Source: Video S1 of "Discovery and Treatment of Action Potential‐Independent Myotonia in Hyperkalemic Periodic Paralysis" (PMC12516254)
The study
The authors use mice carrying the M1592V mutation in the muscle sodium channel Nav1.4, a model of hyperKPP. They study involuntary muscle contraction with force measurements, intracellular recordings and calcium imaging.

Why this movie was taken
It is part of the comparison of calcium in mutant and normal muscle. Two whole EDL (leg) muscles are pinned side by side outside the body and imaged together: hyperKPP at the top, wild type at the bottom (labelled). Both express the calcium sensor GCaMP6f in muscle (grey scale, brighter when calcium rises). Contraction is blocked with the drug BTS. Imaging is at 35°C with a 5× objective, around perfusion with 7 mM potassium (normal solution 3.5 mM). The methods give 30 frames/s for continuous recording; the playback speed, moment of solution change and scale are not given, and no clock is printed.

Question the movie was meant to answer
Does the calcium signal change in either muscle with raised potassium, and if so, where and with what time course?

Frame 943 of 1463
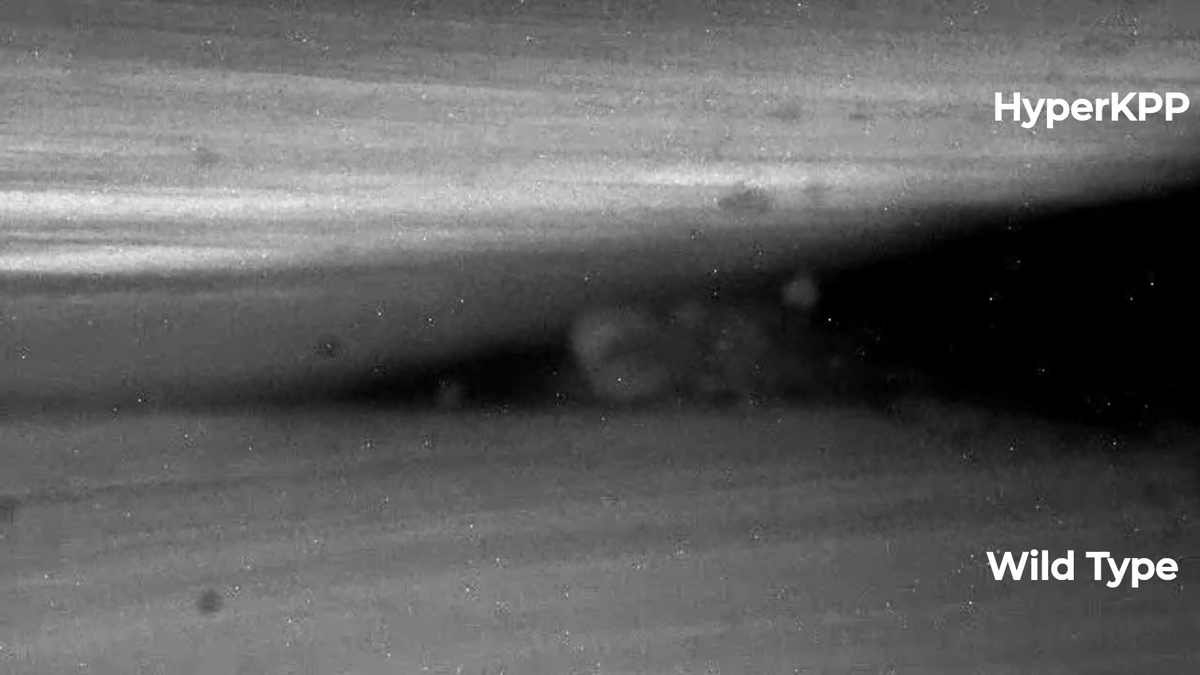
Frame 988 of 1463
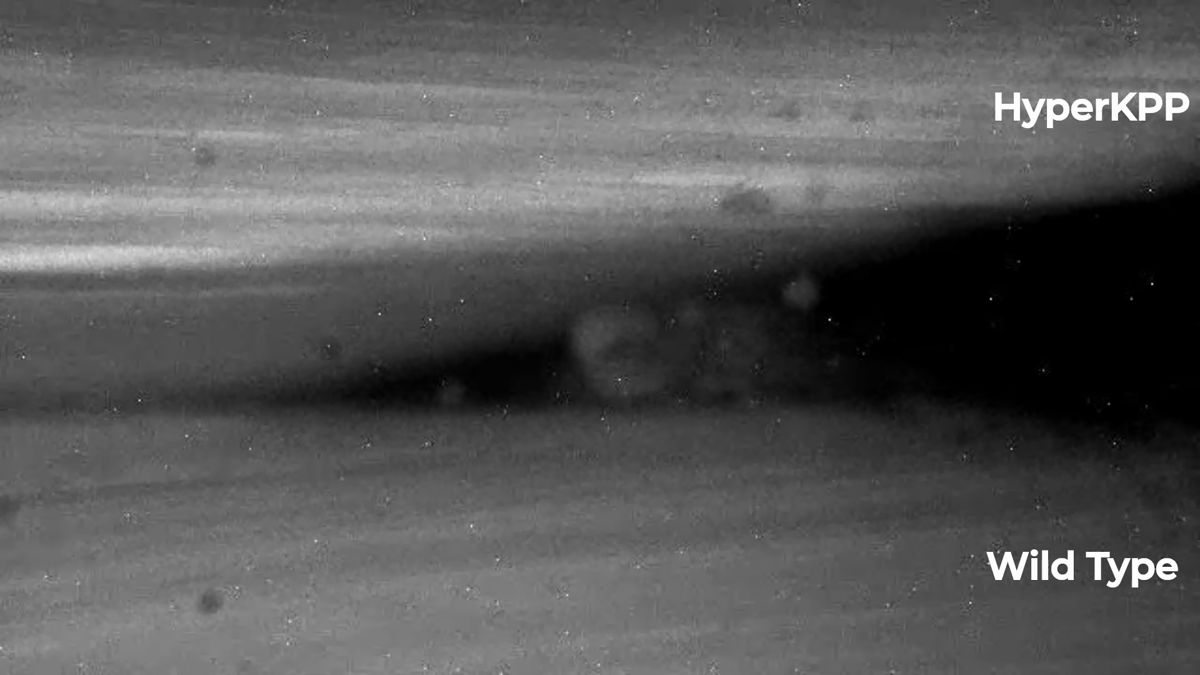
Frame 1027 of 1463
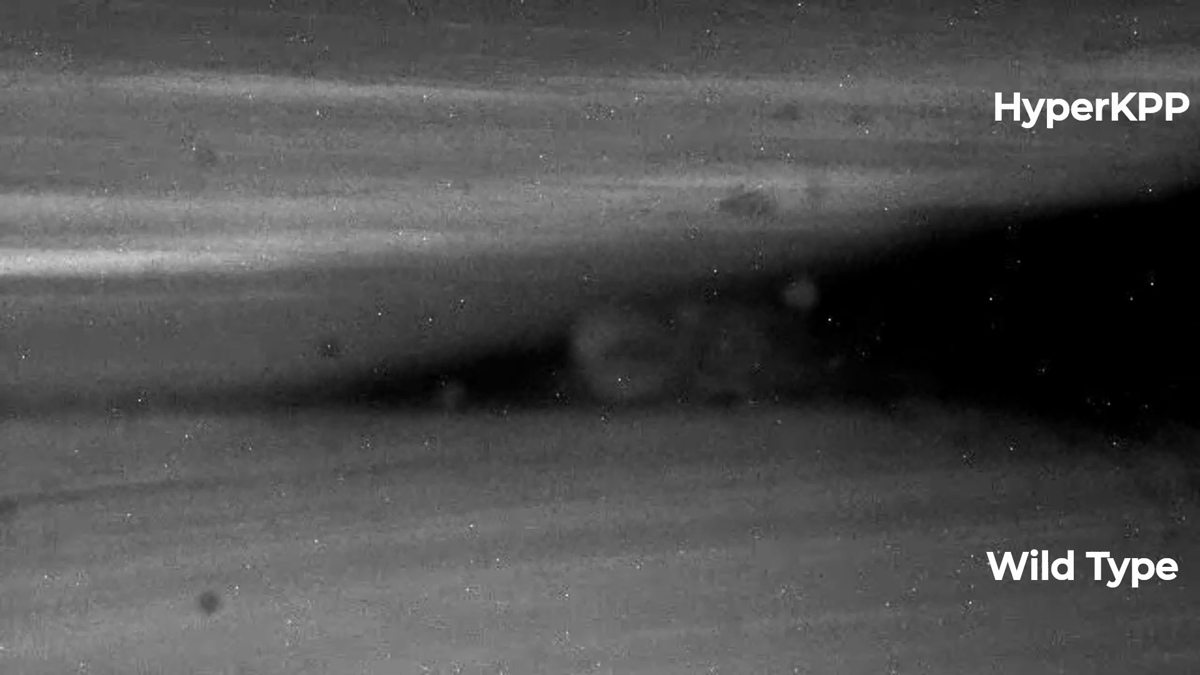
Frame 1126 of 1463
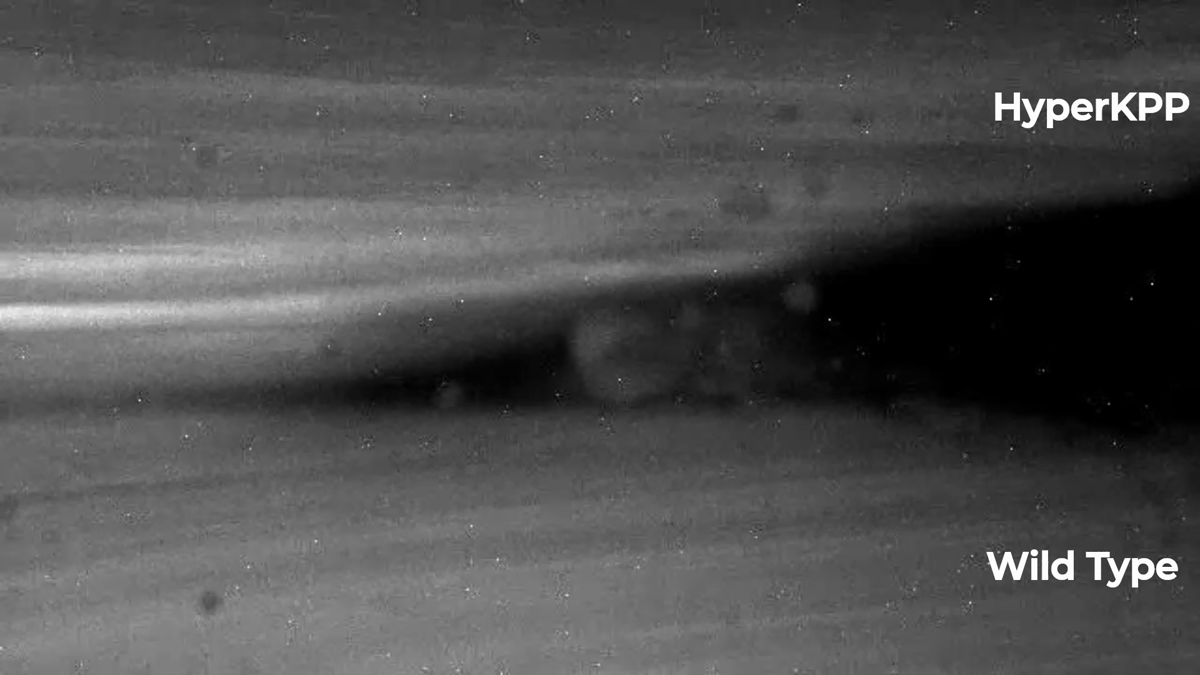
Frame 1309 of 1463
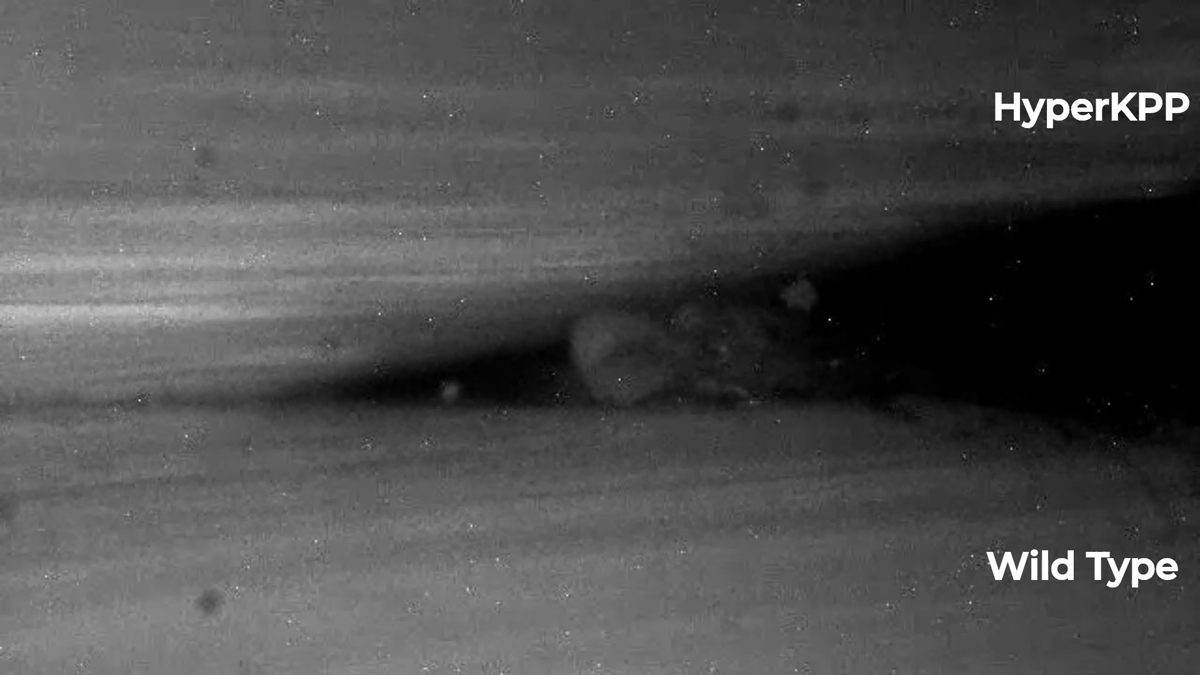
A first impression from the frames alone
Brief pulses light more of the edge fibre's length than the later plateau, which is strongest in one part. Seen: at 1126 the pulse makes a nearly continuous bright line along the tapering edge. At 1211-1253, when the pulses have fused, the band is brightest over roughly the first quarter to third of the field and weakens sharply beyond, and several neighbouring fibres lose brightness at a similar position along the muscle. The earlier edge pulses (418-460) also span the long course. Inference: pulses may be propagated action potentials, whereas the plateau may be a graded local depolarization that decays along the fibre or begins in one region. This would be a spatial test, independent of time course, for action-potential versus non-action-potential calcium. Caveats: the fibres may dive out of focus, neighbours may overlap, and the plateau fibre at 209-543 does span most of the field.

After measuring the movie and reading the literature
Edge fibre's plateau mostly spans its visible length
In one edge fibre of the diseased muscle, the sustained glow looks confined to one part, but most of that appearance is explained by shorter neighbours lighting beside it; the part that switches off with the fibre has about the same length pattern as its brief flashes.

First, what could not be tested. No voltage was recorded from this fibre, neighbouring fibres overlap at 5x, and my main measure assumes that what stays lit after the edge fibre switches off belongs to neighbours. All counts concern one fibre in one episode.

The first reader saw the edge fibre flash as one long line, then, once flashes fused, glow mainly over its first part, and suggested propagated action potentials followed by a local depolarization. The picture is real. But other fibres switch on between the two moments: a step at about 1066 adds fibres with visible ends near x=330 and 600, and another at about 1174 adds a band ending near 650.

The flashes themselves fall with distance, from 69 grey levels at the left to about 45 mid-field and 56 at x=600, in a pattern repeated over eight pairs. The change near x=320 is also present in the first flash train. So a drop there does not by itself mark a plateau.

At about 1300 the fibre switches off along its whole visible length while neighbours remain lit. Plateau minus post-switch-off gives profiles like the flashes (r=0.90 and 0.95). Frame by frame, the far/near ratio is at least 0.8 of the flash value in 23 of 29 plateau frames, with medians of 1.01-1.05 in three windows. The same measure applied to the 1066 step of short neighbours gives -0.11, so it can detect a front-loaded signal. A separate sustained fibre (193-600) spans the field.

Against this: six of 29 frames are below 0.8, and ratios near troughs are unstable. The leftover light is front-loaded (0.35) and partly lies on the fibre's own path at x<~250, so a lasting local component cannot be excluded. The template fit shows far-end amplitude drifting down to 0.48-0.76 while the near end does not. Four of nine late pulses have a weak far end (0.56-0.75) and five do not; near-end neighbours flicker meanwhile.

I conclude that a plateau confined to part of the fibre is not supported, and that overlap is the likeliest cause of the appearance (about 0.75). Whether the plateau is fused action potentials or a uniform depolarization is untested. The paper labels the movie action-potential myotonia and found trains in two of two flashing fibres impaled, in other fibres. Figures 2-7 and S1 contain no profile along a fibre, and Data S2 has no flashes. PMC2571965 shows sharp calcium boundaries within skinned EDL fibres, so such a boundary is possible in principle. Little here is new.

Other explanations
1) A local calcium component in the edge fibre itself, outlasting the switch-off (first reader's idea, narrowed). For: front-loaded leftover partly on its path at x<~250; near end stays raised at 1273 when the far end nearly clears. Against: two separate neighbour lines are visible in the leftover and extra short fibres demonstrably switch on; switch-off shows no fading with distance. The subtraction cannot exclude it. About 10-12%.
2) Temporary weaker conduction or release at the far end in fast firing. For: 4 of 9 late pulses below 0.8. Against: 5 of 9 are 0.87 or more, two pulses measured against the same trough (1192) give 1.01 and 0.56, and near-end neighbours flicker. About 8%.
3) Focus or motion. Against: steady WT sharpness; same path. About 3%.
4) Saturation: would flatten the near end, opposite to the claim. About 1%.
5) Uniform non-action-potential plateau: also full length, so not separable from fused firing by this test. About 30% as the nature of the plateau.

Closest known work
Nearest: PMC12516254 (opened, the source): same movie; flashing = action potentials, prolonged rise = none; no analysis along a fibre. What is left as new is only a negative length comparison in one fibre.
PMC8079152 (opened by keyword passages): myotonic runs ending in plateau potentials in myotonia congenita; voltage, no calcium profile along a fibre in the passages read.
PMC2571965 (opened by keyword passages): skinned rat EDL fibres with sharply bounded stretches lacking calcium release, from unsealed t-tubules; shows a within-fibre boundary is possible, but in another preparation.
PMC7325937 (abstract opening only): prolonged firing leads to loss of excitability; no spatial calcium.

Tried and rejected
Flank subtraction: unstable because flanks hold newly lit neighbours. Template fit: near end contaminated; it also gives the falling far-end amplitude reported above. Deciding measure: differences against the level after switch-off, with a short-neighbour control (-0.11) and a full-length sustained fibre; its weakness is the assumption that the leftover belongs to neighbours. An earlier statement that the far end stays raised throughout 1213-1260 is withdrawn: it nearly clears at some troughs. Not runnable: two-site voltage, confocal separation, TTX, conduction timing (every third frame, unknown playback speed).

